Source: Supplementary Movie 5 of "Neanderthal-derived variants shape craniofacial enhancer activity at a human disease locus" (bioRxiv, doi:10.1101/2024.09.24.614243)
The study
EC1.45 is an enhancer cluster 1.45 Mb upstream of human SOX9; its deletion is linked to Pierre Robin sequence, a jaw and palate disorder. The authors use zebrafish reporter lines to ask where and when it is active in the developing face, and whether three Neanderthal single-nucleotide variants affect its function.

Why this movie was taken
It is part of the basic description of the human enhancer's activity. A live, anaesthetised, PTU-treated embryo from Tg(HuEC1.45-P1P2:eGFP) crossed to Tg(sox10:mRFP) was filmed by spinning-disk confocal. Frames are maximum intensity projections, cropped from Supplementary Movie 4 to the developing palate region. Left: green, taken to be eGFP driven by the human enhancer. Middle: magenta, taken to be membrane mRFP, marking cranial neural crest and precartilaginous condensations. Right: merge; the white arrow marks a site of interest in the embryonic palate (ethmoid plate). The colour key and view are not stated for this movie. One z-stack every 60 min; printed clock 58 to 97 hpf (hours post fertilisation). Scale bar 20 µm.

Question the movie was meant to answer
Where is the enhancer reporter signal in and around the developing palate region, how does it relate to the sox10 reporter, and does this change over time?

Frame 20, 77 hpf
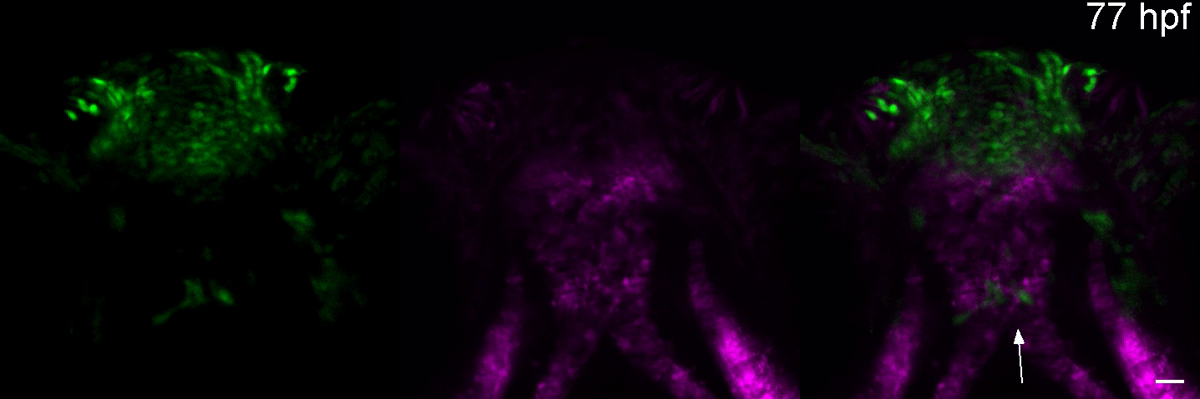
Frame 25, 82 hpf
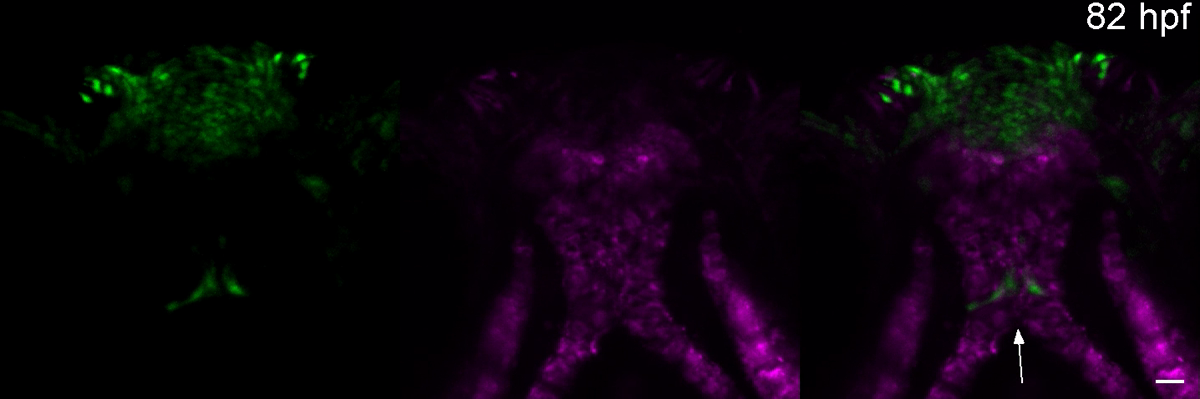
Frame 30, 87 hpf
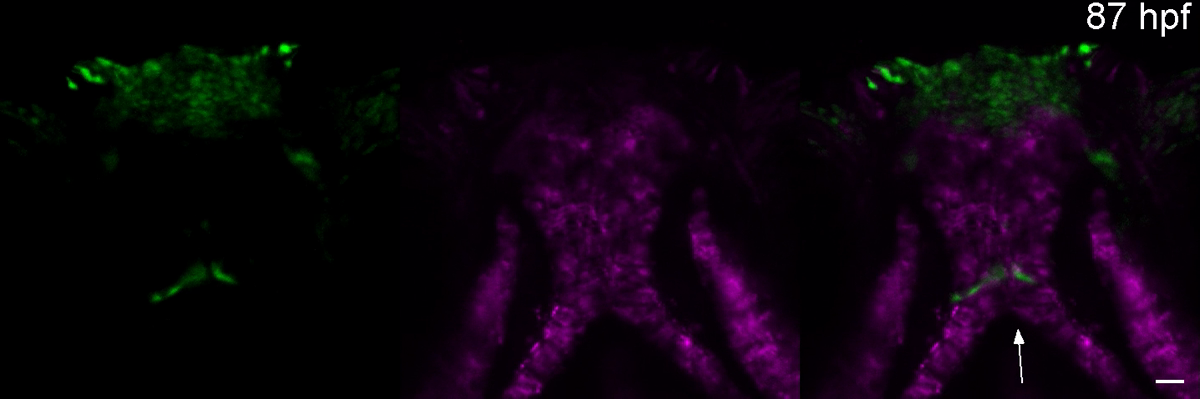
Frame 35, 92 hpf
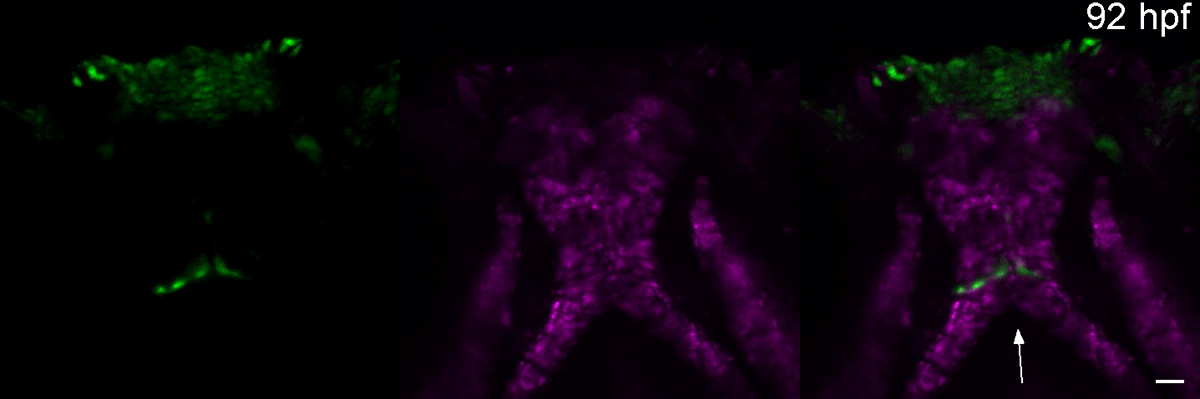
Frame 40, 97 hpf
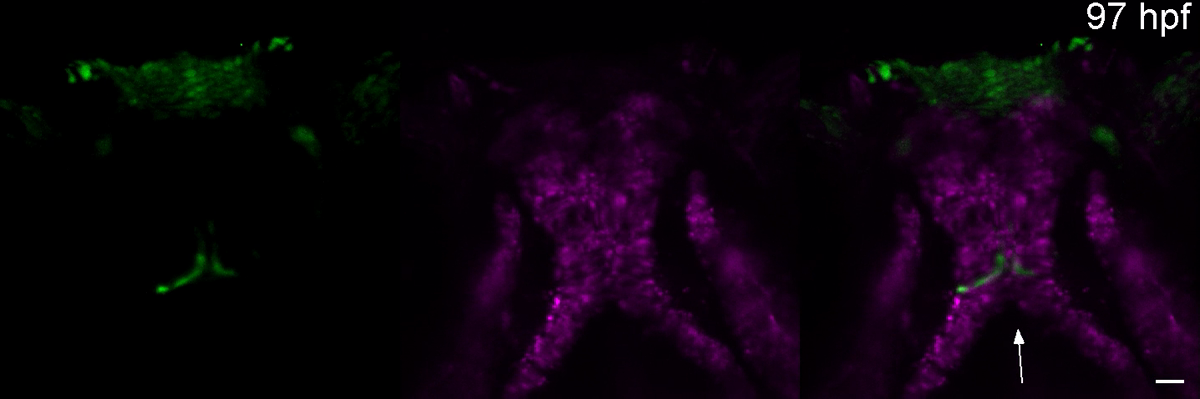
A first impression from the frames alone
Frontonasal mesenchyme reorganises from obliquely streaked cells into transverse layers with a brighter midline ladder. Seen: in close-up the midline mesenchyme has mostly oblique or fan-like streaks at about 63–73 hpf. By the 80s a brighter central column appears, and at 87–97 hpf it resolves into short transverse bars stacked front to back, with flat transverse cells along the posterior edge facing the cartilage. The notes record only narrowing of this band. Inference: cells could be flattened by the advancing plate, or could be an organised midline primordium of the upper lip, premaxilla or kinethmoid/ligament system. The persistence of a bright midline column while side bands fade favours a distinct population over simple compression.

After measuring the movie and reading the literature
Face cells look side-to-side as band shortens
In one filmed zebrafish, labelled cells in front of the developing palate look modestly more side-to-side after about 85 hours as their band shortens, but this comes from the flanks rather than a new midline ladder, and its cause cannot be told from these flattened images.

Some enhancer-labelled frontonasal neural crest is said by the authors to join the zebrafish palate (ethmoid plate). The first reader looked at what stays in front of it and saw streaked cells becoming transverse layers with a new, brighter midline ladder.

What cannot be decided comes first. Only projections of one embryo exist, with no single sections and no second embryo at 4 dpf. I hoped that tilting the final volume in Supplementary Movie 3 would tell true layers from a viewing effect: the green band lost its layering on tilting. But the cartilage in the other channel changed just as much (0.05 to -0.34, against 0.20 to -0.17 for the band). Blur along the optical axis explains both, so I withdraw that test.

What is seen: the band as a whole becomes modestly more transverse. Its index averages 0.15 at 72-84 hpf and 0.24 at 85-97 hpf, and 9 of 13 late frames exceed every early frame. Plate texture does not change in step. The ladder description fails, however. Midline alignment fell, from 0.30 to 0.20; the flanks gained. The midline was more transverse than both flanks in 12 of 13 early frames but only 1 of 13 late ones. The bright strip is present, but its contrast exceeded 1.2 in 12 of 13 frames both early and late, so it was not shown to emerge in the 80s.

Meanwhile the band shortens from 143 to 57 px and its summed eGFP falls almost threefold. Digitally squashing earlier frames gives more layering (0.46-0.57) than observed (0.38), so shortening is sufficient but over-predicts. It could reflect the tissue turning away from the viewer: at 2 dpf it lies on the curved front of the head, and the authors draw it at the front edge by 4 dpf. It could equally reflect compaction by the plate, or loss of bright oblique flank cells. I favour shortening of either kind (about 65%) without separating them. A distinct lip, premaxilla or ligament primordium is not excluded (about 10%), but has no marker, lineage, late brightening or midline gain in alignment behind it.

Figure 2B at 4 dpf displays the bars without comment, apparently in the same embryo; other figures opened are earlier, oblique or of other regions. The nearest paper opened traces frontonasal crest into the plate (PMC7774891). What remains new is a small, unreplicated change in projected texture; interest is low.

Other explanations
A. Geometry (foreshortening): about 35%. For and against above; head tilt was not measured in 3D. B. Compaction by the advancing plate: about 30%. For: rear edge recedes as the magenta front advances. Against: no mechanical test; midline, directly before the plate, did not become more transverse. C. Selective loss: bright, obliquely arranged cells beside the nasal pits dim, leave the view or move, exposing weaker transverse texture: about 25%. For: eGFP sum falls almost threefold; side clusters vanish; the gain is in the flanks. Against: cells were not tracked. D. Distinct organised midline primordium (lip, premaxilla, kinethmoid, ligament): about 10%. For: a bright central strip persists in 12 of 13 late frames. Against: equal contrast early (12 of 13), midline alignment falls, no marker or lineage. E. Codec or scan lines: very unlikely; the bars appear in the still of Fig 2B and the plate texture does not change in step.

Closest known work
Nearest opened: PMC7774891 (passages): photoconverted frontonasal crest populates the medial ethmoid plate, and esrp1/2 loss clefts plate and upper lip margin. Same tissue source; it does not, in passages read, describe the orientation of cells left in front of the plate. What is left as new is only that descriptive, single-embryo change in projected texture. PMC13155309 (passages): 4D lower-jaw mesenchyme at 36-48 hpf, where oral ectoderm folding constrains it and rearrangement rather than cell shape drives elongation; similar idea, different tissue and stage. PMC12912267 (passages): facial ligaments and tendons; midline ch-SH tendon is ventral throat. PMC6013018: review of frontonasal and maxillary convergence. PMC8126411 (abstract only): chick frontonasal cell movements. Swartz et al. 2011 seen only as cited.

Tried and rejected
Tilt test of Movie 3 withdrawn: cartilage control changes by the same amount (-0.39 versus -0.37), and the corner-cell control was inconsistent. First automatic midline tracking locked on to a side cluster, discarded. Magenta symmetry axis weak (correlation 0.34-0.58), so early midline is uncertain by roughly 10 px. Stretching frame 40 by 2.51x overshoots to -0.32: uniform squash over-predicts. Lens-to-front measure is limited by its search floor. Literature searches for zebrafish lip, premaxilla or kinethmoid precursors gave no matching description, in an openly licensed subset only.

